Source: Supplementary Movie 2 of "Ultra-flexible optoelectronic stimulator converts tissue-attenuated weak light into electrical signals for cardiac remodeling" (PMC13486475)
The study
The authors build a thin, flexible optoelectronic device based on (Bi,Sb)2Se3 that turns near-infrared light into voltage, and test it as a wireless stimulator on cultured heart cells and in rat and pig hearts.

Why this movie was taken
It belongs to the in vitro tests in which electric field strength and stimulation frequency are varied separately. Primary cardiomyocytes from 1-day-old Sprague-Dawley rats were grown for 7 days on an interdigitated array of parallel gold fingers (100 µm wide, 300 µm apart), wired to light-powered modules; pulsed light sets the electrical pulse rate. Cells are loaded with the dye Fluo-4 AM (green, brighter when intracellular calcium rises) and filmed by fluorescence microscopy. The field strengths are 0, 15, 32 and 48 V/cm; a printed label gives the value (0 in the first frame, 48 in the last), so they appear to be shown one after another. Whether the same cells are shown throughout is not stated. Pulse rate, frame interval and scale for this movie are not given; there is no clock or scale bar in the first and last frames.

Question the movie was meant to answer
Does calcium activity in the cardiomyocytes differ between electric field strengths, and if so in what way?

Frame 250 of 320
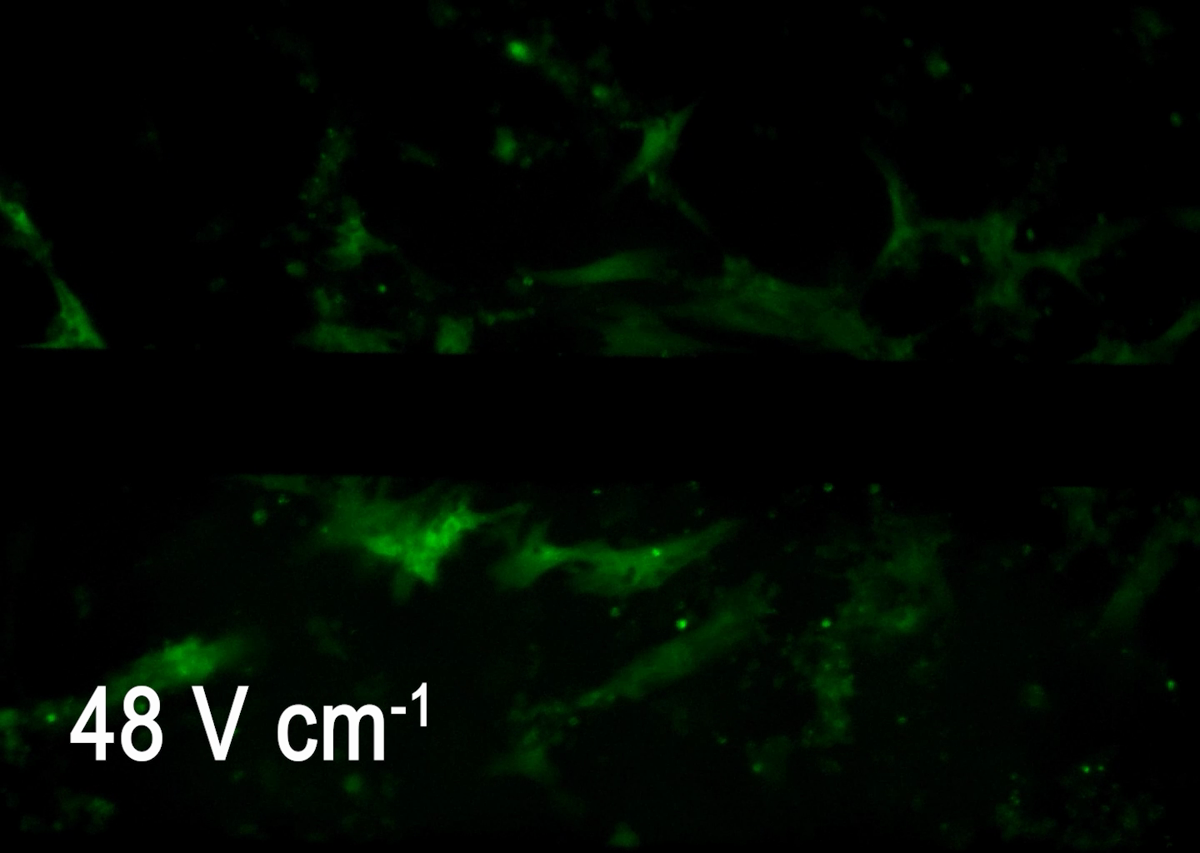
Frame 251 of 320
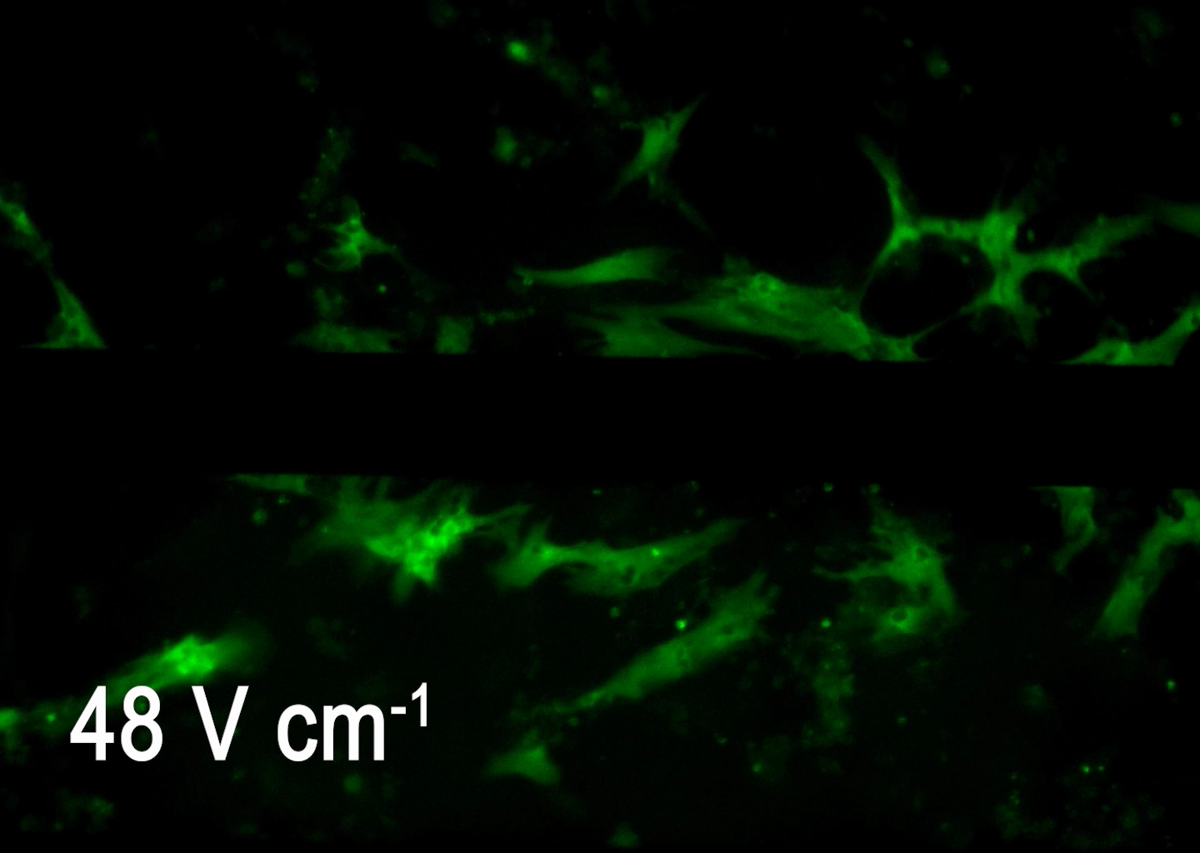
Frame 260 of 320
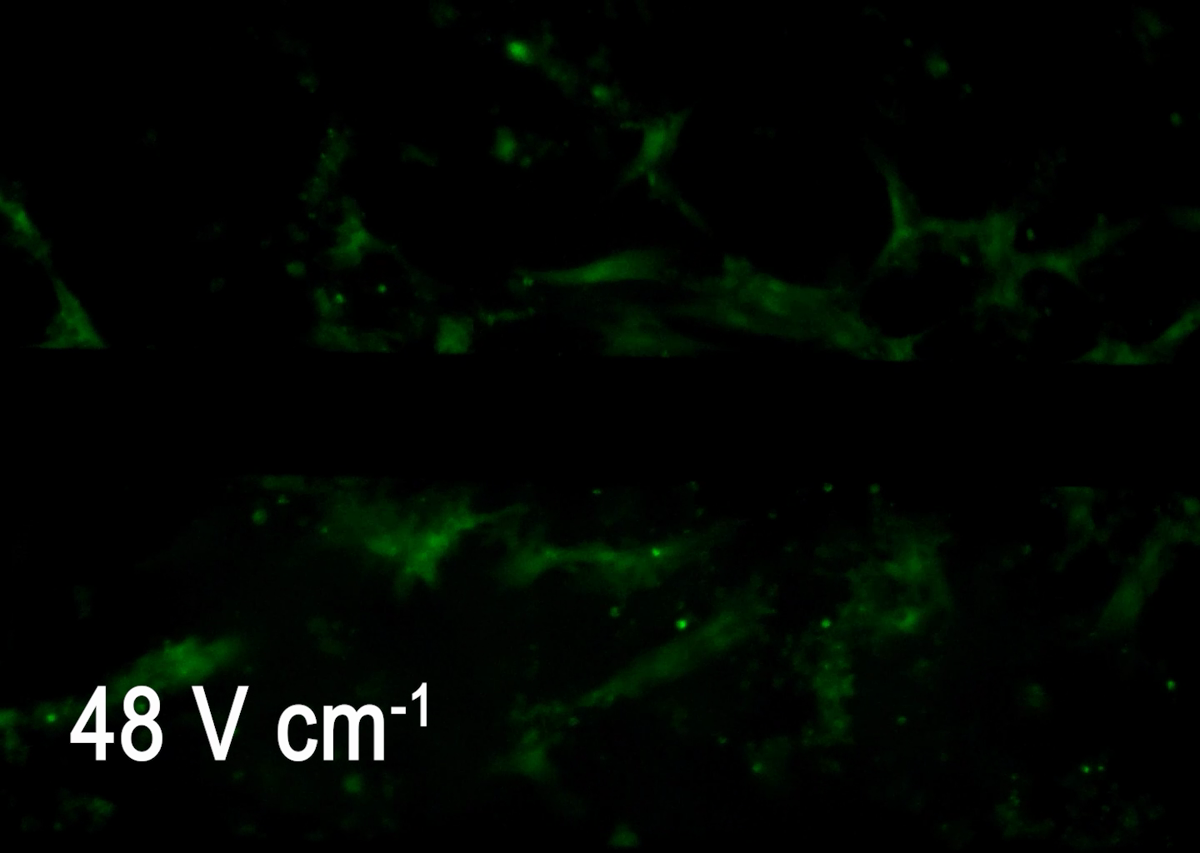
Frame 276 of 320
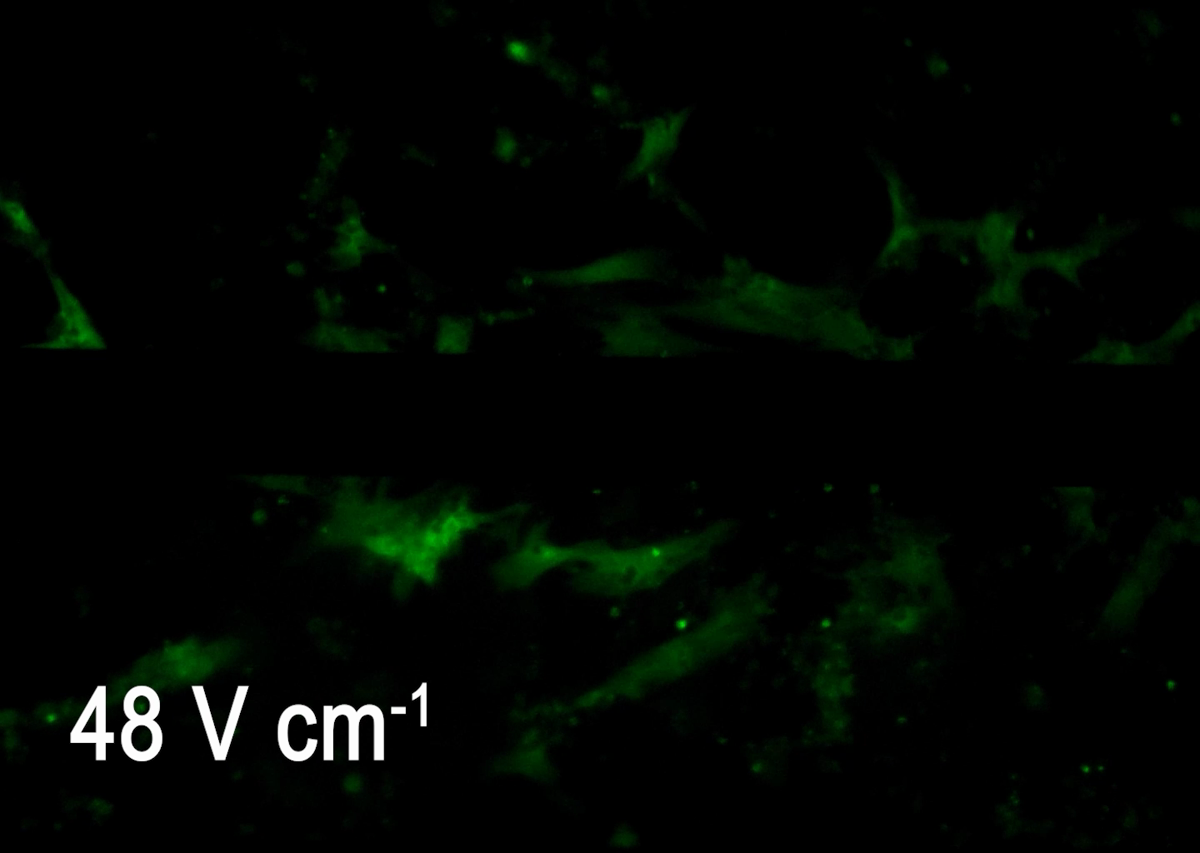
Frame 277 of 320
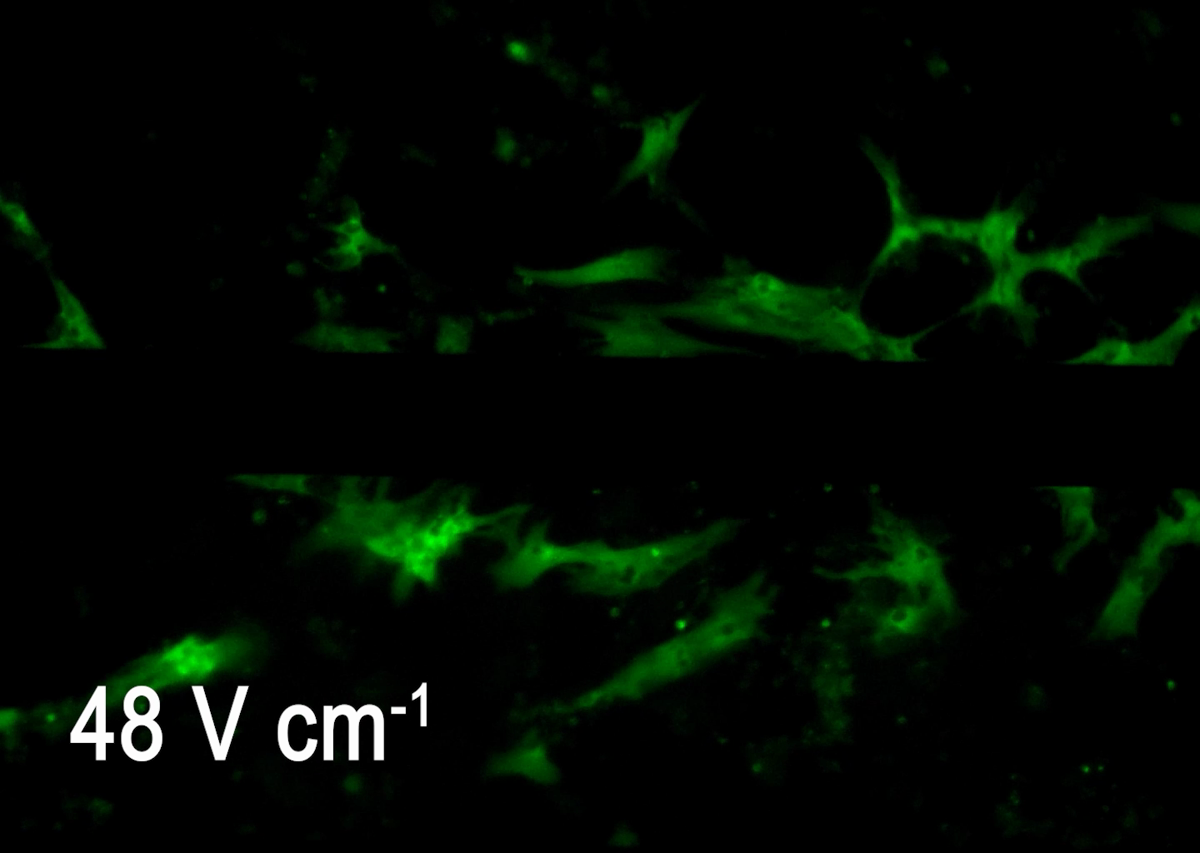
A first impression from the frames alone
A beat after a rest is usually followed by a coupled beat at a nearly fixed 3 to 4 frames. Beats following rests of about 8 frames or more (276-277, 305-306, 317), and the clip's first beat at 250-251, are each followed by another shared beat 3 to 4 frames later (254, 280, 309, 320). The beat at 291, after a shorter gap of about 7 frames, is not; its successor comes at 296-297. Each coupled beat rises before clearance is complete. In cardiac electrophysiology, a fixed coupling interval suggests an extra beat tied to the preceding one (triggered activity or a returning re-entrant wave). A fast pulse train near the refractory limit with intermittent capture is the main alternative. The mechanism is inference; the timing is from the notes and partly visible in the sheets.

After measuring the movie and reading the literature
Heart cells fire in stuttering bursts at 48 V/cm
In the one clip filmed at the strongest electric field, rat heart cells stopped beating evenly: each of the four beats that opened a group was followed by a smaller one about 0.6 seconds later, and some groups went on into longer runs; whether the field caused this is untested.

Neither cause nor mechanism can be tested here. There is one field at 48 V/cm, no pulse timestamps, no pulse-off clip of it and no voltage; Movies 1 and 3 are sampled too coarsely.

What is seen is uneven beating. The detector that finds regular rhythms at 0, 15 and 32 V/cm (interval CV 0.05-0.07) gives 0.77 at 48. Each of the four beats that open a group is followed 3.0-3.2 frames later by another, which rises in 17, 17, 19 and 18 of 19 active regions; the gap is exactly 3 frames in 69 of 76 region-beats. The follower rises about a quarter as much and begins at 66-76% of the lead peak. A non-cell patch only bleaches. Matching Fig. S13b implies 0.2 s per frame, so the delay is about 0.6 s.

The reader's account needs narrowing. Beats at 257 and 284-285 were missed. The groups are a triplet, a run of five and two pairs. One 3-frame interval follows no rest, the rest before 251 was not filmed, and shuffling gives p = 0.085. A short first interval within a group is fair; a fixed coupling to rest is not established.

How do groups start? Before 251 and 306 a few regions, including the left edge, rise ahead of the rest; before 317 the lower left does; at 277 nine of 19 are already rising, so no origin is resolved. Left-edge and lower-left cells also fire with little spread at 261, 281, 289, 290 and 314. So the shared rests are not silent. I infer several self-firing sites in a patchy culture with failed spread, about even odds. A triggered second depolarisation fits the small, evenly timed follower. A pulse train is not excluded: onsets do not lock to 1 Hz, but neither do the regular 32 V/cm beats, so that test is weak, and a 3.33-frame period is borderline, p = 0.056. No re-entrant front is visible.

The paper plots the first 10 s in Fig. S13b and stresses 32 V/cm as threshold and optimum; I found no comment on bursts. Figs S11 and S12 show viability and wiring, not pulse timing. Bursts between pauses are known in unstimulated rat monolayers (PMC4452796). The result is real but modest: one more case of irregular beating, partly plotted already. Timed pulses switched on and off over one field, filmed faster, would decide.

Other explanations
1. Triggered activity or early afterdepolarisation, 23%. For: small follower of similar size, starting at 66-76% of the lead peak, 4 of 4 beats, 69 of 76 region-beats at exactly 3 frames. Against: no voltage; a plain early beat would look the same at this sampling; the second group continues as a slowing run. It overlaps with the best explanation.
2. Pulse train with intermittent capture, 17%. For: pulse rate not stated anywhere I found; a 3.33-frame period is borderline (R = 0.49, p = 0.056); fast trains are undersampled and cannot be excluded; follower beats appear nearly everywhere within one frame, as a field pulse would give. Against: lead beats 251, 306 and 317 start in a few regions before the rest; gap of about 4 s without a shared beat.
3. Re-entrant wave, 8%. For: short cycle, self-termination. Against: no travelling front at 254, 280, 309 or 320, though an off-view circuit is possible.
4. Imaging or editing artefact, 2%. Against: smooth non-cell region, cells differ in timing, no splice found.
Cell damage by the field is not supported by live/dead images of other fields at 48 V/cm (Fig. S11c), but this field was not tested.

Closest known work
Nearest opened: PMC4452796 (passages), neonatal rat cardiomyocyte monolayers with pauses over 3 s and 'occasional pauses between bursts of faster beats' on a PDMS substrate. Same: bursts and pauses in the same cell type, with no field. Left as new: only the description, in one clip at 48 V/cm, of a reduced second beat about 0.6 s after each group's first beat. It cites Bub et al. 1998, 'Bursting calcium rotors in cultured cardiac myocyte monolayers' (PMC21500; attempted, not in the open collection), by title the nearest match for bursting, unread. PMC5644204 (opened, passages): tachyarrhythmia in rat monolayers, activity arising at outer electrodes; no paired beats in the passages. PMC8178324 (opened, passages): synchronised intervals in clusters; no bursts in the passages. Seven searches listed no title or opening describing a coupled beat after a pause at high field in this preparation.

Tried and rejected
Lamp flicker or splice: rejected. My earlier statement that one left-edge cell leads 3 of 4 group-opening beats: withdrawn after counting; the left edge is among the earliest regions but shares the lead (3, 9 and 5 of 19 regions for 251, 277, 306), and the lower left leads 317 by one frame. 1 Hz or half-period pulse clock: not supported, but 32 V/cm beats also fail it, so the test is weak. Free period scan: 3.68 frames, R = 0.65, p = 0.43. Segment length of 10 s (7.5 frames/s): rejected by Fig. S13b; ignore the 'mean s' column of a check. Replication in Movies 1 and 3: too coarse. Travelling re-entrant front: none seen.

